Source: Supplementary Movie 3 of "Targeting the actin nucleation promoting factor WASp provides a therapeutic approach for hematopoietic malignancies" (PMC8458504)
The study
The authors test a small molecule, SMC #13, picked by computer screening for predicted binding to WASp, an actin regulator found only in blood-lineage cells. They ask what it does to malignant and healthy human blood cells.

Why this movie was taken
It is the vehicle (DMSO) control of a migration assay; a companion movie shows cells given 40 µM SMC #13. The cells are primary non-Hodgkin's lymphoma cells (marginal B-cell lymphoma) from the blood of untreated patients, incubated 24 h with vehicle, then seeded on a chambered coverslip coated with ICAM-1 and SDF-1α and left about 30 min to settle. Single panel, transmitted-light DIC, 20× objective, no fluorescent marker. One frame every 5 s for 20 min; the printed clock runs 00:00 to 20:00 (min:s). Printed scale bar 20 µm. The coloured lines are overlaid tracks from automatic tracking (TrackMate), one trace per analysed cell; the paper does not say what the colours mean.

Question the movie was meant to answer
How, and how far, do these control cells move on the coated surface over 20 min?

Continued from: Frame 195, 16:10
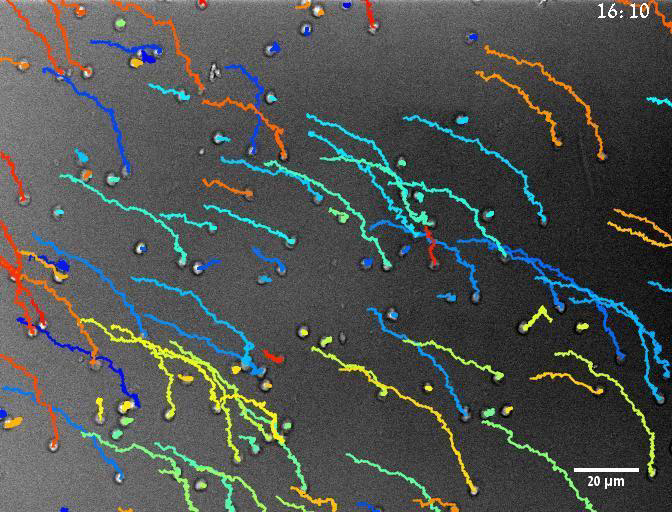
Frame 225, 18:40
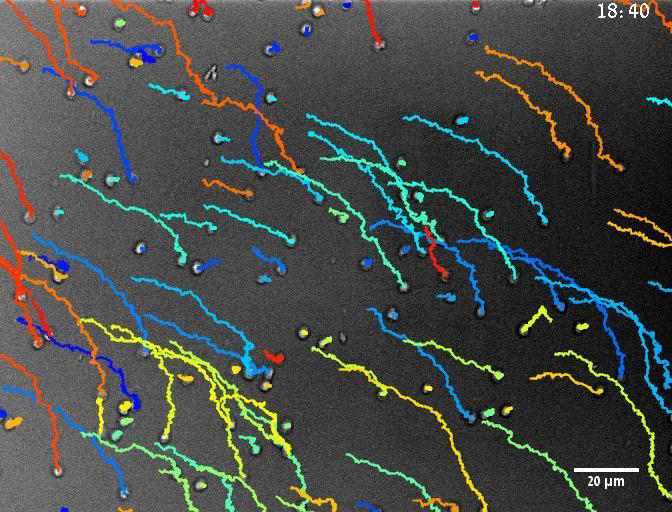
The lymphoma cells' shared heading is now splitting by region, which a single uniform current could not produce. In the upper half and centre, several movers swing from steep back toward the oblique course, and one near the upper downstream corner travels mostly along its original direction. Lower in the field, others keep going straight across it or edge slightly back. Most gain about one and a half to two and a half diameters in 150 s, the usual pace, without bursts.

New cells appear at the upper margin, as expected if cells are carried in from that side. A small fleck shifts about one diameter with its neighbours, and an irregular clump tilts while barely moving. Slow, swirling transport, perhaps thermal convection, therefore remains the simplest explanation.

One long-travelled cell in the downstream half now virtually stops while nearby cells keep moving, consistent with LFA-1–ICAM-1 grip or nonspecific sticking. The doubled-back cell still holds position, and no protrusion is resolved, so WASp-driven crawling remains unproven.

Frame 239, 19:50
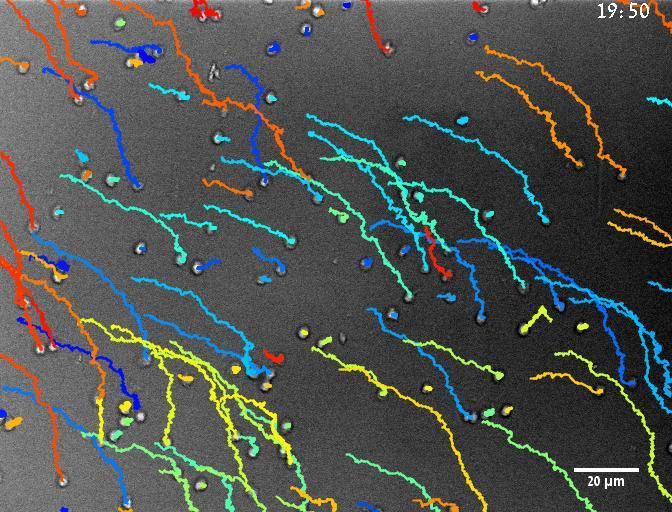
The lymphoma cells drift on with only a slight change of course. Most movers, low in the field as well as in the upper half, lean back a little toward the oblique line, but their common heading stays about 50° off the first course. Lower-left cells still run steeper than those higher up, so the regional split has narrowed rather than closed. One mover near the downstream edge that had travelled steeply hardly moves at first, then advances in steps, ending nearly along its original heading. Most gain about two-thirds to one and a third diameters in 70 s.

The clearest event is a release. The mover deflected earlier, after sitting against the anchored cell's flank for more than two minutes, breaks clear around 19:10–19:20 and moves about a diameter downstream by 19:50, while the anchored cell stays. The overlaid trace does not follow it. Carriage past an obstacle after a contact fails fits this well, though a crawling cell could also pull free. A small untracked fleck covers about half a diameter along the oblique line, as drift would.

Many cells remain held, including the doubled-back and against-trend cells, by LFA-1–ICAM-1 bonds or nonspecific sticking. With no protrusion resolved, track length probably reports grip against drift more than WASp-driven crawling, a caution for comparing these controls with SMC #13.

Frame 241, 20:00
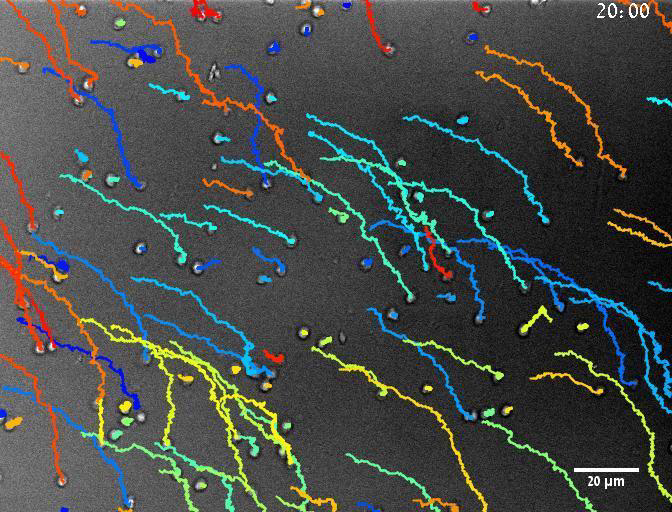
The lymphoma cells end as they have behaved throughout, held or slowly drifting. In these last 10 s most movers gain no more than about a quarter of a diameter, close to tracking jitter. The doubled-back and against-trend cells hold position, and no cell clearly breaks free or arrests.

Over 20 min, the farthest-travelled cells moved about 15–17 diameters on smoothly curving, broadly parallel paths, near one diameter per minute at first and about 0.7 later, while many others stayed within one or two diameters of their start. Lymphocytes can crawl at such speeds, so pace alone does not separate crawling from drift. A small fleck of debris, jittering thermally and so not stuck down, drifted about as far, roughly 15 diameters. That and the shared turns suggest that a wandering current supplied much of the displacement and that grip, by LFA-1 on ICAM-1 or nonspecific sticking, decided who travelled. The doubled-back cell's bent, partly upstream path, about three diameters long, remains the best hint of active movement. With no protrusion resolved, WASp's contribution is unproven: a shorter track with SMC #13 could mean less crawling, stronger adhesion or weaker flow.

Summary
Lymphocytes on a vessel-like coating use SDF-1α–CXCR4 signalling to activate LFA-1, which grips ICAM-1; in lymphocytes generally, WASp–Arp2/3 actin then helps push the front forward. What the movie shows is grip and displacement, not actin. From the first minutes these lymphoma cells divide into held cells and travellers, often side by side. The travellers share a heading that rotates gradually: oblique by 04:55, about 45° off the first course by 10:25, and about 50–55° off from 16:10 to the end, with modest regional differences at 18:40. Their pace falls from about one to about 0.7 diameter per minute. Loose debris drifts the same general way, so a weak, wandering current probably supplies much of the movement. Some cells change state: one held cell lets go around 13:45–14:30, and several travellers stall. One traveller meets an anchored cell at 13:05, slips along its flank and breaks clear around 19:10–19:20. Cells are still settling at 02:25 and 12:20. Bodies stay compact, with no front or tail resolved.

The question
The movie answers it partly. How far is clear from the tracks: the farthest cells moved about 15–17 diameters, roughly 60 µm by the printed bar, while many stayed within one or two diameters of their start. The bar makes the cells only about 4 µm across, small for lymphocytes, so it may understate real distances, perhaps twofold. The path shape is also clear: persistent, curving, broadly parallel tracks, seen at 07:25, 12:20 and 20:00, rather than independent wandering. By what means is not answered. Shared turns and co-moving debris point to drift limited by adhesion; crawling may contribute but is not demonstrated. The tracks are therefore an uncertain baseline for WASp-driven migration.

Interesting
1. Distant cells turn together. Two debris clumps turn with them until they leave or stick, and a freely jittering fleck drifts about 15 diameters, as far as many cells, though it turns less. This probably reports fluid transport (fairly confident), although a changing chemokine gradient could also redirect cells. In the companion SMC #13 movie nearly all cells stay put, yet the few long travellers go about as far on parallel oblique lines. The treated sample may therefore differ in how many cells are loose rather than in how fast loose cells move. Passive beads, a sealed chamber and fixed cells would test this.

2. Held and travelling cells sit side by side throughout. They may differ in CXCR4 or active LFA-1, or the patient sample may mix malignant and normal cells; nonspecific sticking is an alternative. The difference is certain, its cause is not. LFA-1 blockade, an ICAM-1-free coating, and staining for light chain and active LFA-1 after tracking would test it.

3. Two cells move against the drift. One goes up to one diameter upstream and sideways in the first two minutes, doubles back, and creeps on its own line until about 13:30, about three diameters in all. Another moves over a diameter upstream by 08:40, then holds. Neighbouring held cells shift only about a third of a diameter together, so these two may be crawling (moderate confidence). Mouse marginal zone B cells can migrate upstream under flow, a behaviour of leukocytes on ICAM-1 (PMC10651737), but the current here is probably far too weak to steer them. Higher-magnification imaging with an actin reporter, plus Arp2/3 inhibition or WASp depletion, would show whether they build a WASp-dependent front.

